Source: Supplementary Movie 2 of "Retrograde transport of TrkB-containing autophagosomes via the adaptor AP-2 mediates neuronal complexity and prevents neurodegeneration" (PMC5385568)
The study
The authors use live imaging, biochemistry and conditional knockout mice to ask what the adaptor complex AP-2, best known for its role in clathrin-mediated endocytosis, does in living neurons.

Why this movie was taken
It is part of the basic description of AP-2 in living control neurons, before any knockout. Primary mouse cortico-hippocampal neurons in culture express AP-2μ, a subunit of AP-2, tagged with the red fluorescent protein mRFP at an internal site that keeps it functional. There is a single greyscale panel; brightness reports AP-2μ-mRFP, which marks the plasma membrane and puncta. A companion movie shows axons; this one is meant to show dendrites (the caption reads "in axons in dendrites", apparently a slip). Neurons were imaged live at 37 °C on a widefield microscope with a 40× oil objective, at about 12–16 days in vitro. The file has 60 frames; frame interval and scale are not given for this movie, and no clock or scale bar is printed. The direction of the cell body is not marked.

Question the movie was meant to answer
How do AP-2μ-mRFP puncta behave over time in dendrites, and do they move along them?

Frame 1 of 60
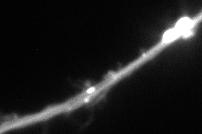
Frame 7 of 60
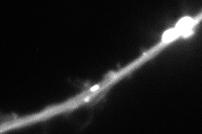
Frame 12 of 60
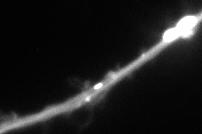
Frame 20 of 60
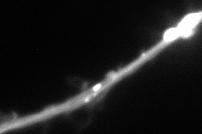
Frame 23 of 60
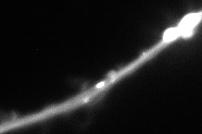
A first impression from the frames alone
AP-2μ rides a persistent body that moves in both directions along the dendrite, unlike a pit that forms and fades in place. Seen: one saturated body is traceable throughout. It creeps forward to about frame 14, slides back by 17, runs forward to 32, then reverses several times, while the edge punctum hardly moves and the dimmer punctum shifts much less. Known: AP-2 classically leaves vesicles soon after they pinch off. Inference: AP-2 may stay on, or be recruited to, a long-lived organelle such as an endosome, autophagosome or amphisome, and may help link it to motors. Saturation hides moderate AP-2 loss or gain, and an overexpression aggregate pulled along the shaft would look similar.

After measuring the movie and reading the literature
AP-2 body shuttles both ways in a dendrite
One bright spot of the endocytosis protein AP-2 lasts a whole movie and travels back and forth along a dendrite, as the paper's own figure already plots, but the paper's overview picture suggests that the "towards the soma" arrow on that plot points the wrong way.

What the body is could not be tested: this movie has no organelle marker, no free-mRFP control and a saturated core, and it is the only dendrite movie.

What is seen is clear. A coated pit should gather AP-2 and lose it in place. Here one bright AP-2 body is present in 60 of 60 frames and moves along the shaft, creeping forward, slipping back, making a long run and reversing again: four runs each way. Two dimmer puncta stay nearly still and drift is at most half a pixel. On a scale and interval inferred from the paper's figure, the longest runs are 3.3 um forward and 1.65 um back, near 0.5 um/s. The observation is confirmed for this one body.

The interpretation is partly supported. In axons the paper shows AP-2 moving with LC3 at this speed and binding dynactin, and a similar shuttling body is in the axon movie. A carried aggregate remains possible, and later work found p150Glued-AP-2beta objects in neurons largely immobile. Whether AP-2 links the body to motors is untested.

It is not new. Figure 1a,b shows this body and its zigzag kymograph. Two-way motion of late endosomes in dendrites is also known.

Checking raised a question of direction. The kymograph arrow puts the soma on the left, and the text says no retrograde transport was seen in dendrites, though the supplement counts 0.71% retrograde. The overview boxes the dendrite field, and only the unrotated movie fits it: same bend, same loop below, same swelling at upper right, from which the shaft runs to the soma. Distances agree roughly; slopes read by eye differ by up to about 11 degrees. If right, upper right is somaward. Two faint fast carriers go that way (z 11.0 and 10.9; shuffled maximum 7.3; best opposite track 5.4).

The bright body does not settle it. It ends somaward of its start, but its runs show no significant bias (p=0.53) and after frame 32 it loses ground. The fast carriers, near 1.9 um/s, exceed the speed the paper gives for AP-2 carriers, so they may be a different organelle. An arrow copied from the axon panel would explain the mismatch; that is inference. The pooled percentages cannot be rechecked, and mixed microtubules mean direction would not identify the motor.

Decisive: the uncropped recording with the soma in view, then unsaturated endogenous AP-2 with LC3, Rab7 and clathrin.

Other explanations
1. Overexpression aggregate, free or carried by an organelle, about 25%: for it, the body is far brighter than other puncta and saturated swellings lie on the same dendrite; against it, tag function is argued by the source, but I saw no mRFP-only dendrite control.
2. Endosome or lysosome without LC3: not separable here, included in the main reading.
3. Pit or coated membrane patch gliding on the surface, about 5%: against it, persistence and runs of several um.
4. Several puncta mistaken for one, about 3%: the track has no gap.
5. Drift, stretch or splicing, below 2%.
For the direction of travel: the authors may know the soma's side from other evidence, or the box may mark a similar field; against this, only the unrotated movie fits the box.

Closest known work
Nearest: PMC5385568 (source, opened): same body plotted; AP-2/LC3 cotransport in axons. Left as new: only the likely soma side.
PMC7271323 (passages opened): AP-2mu moves with BACE1 carriers in axons; BACE1 at 0.35-0.37 um/s; no dendritic AP-2 motion in those passages.
PMC11101406 (passages opened): p150Glued-AP-2beta objects in neurons largely immobile, which does not favour AP-2-dynactin shuttling; interaction on lysosomes and autophagosomes in Rat2 cells.
PMC10035078 (passages opened): Rab7 compartments in dendrites move about 50:50 both ways, with dynein; AP-2 not mentioned there.
PMC6884526 (abstract only): TrkB amphisomes and dynein in axons.

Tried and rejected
Drift, splicing or stretch as the cause. 1 s per frame (fails the Fig. 1a 20 s panel). Net somaward bias of the body (not significant; dropped). Integrated brightness as AP-2 content (18.0-21.8 thousand grey units including background and saturation, not interpretable). Peak tracking on the saturated core (noisy, replaced). A first carrier scan that masked the second carrier (redone). Automatic tracking of Movies 3 and 4 (failed). Rotated or mirrored overview match (does not fit). Published correction (none found).

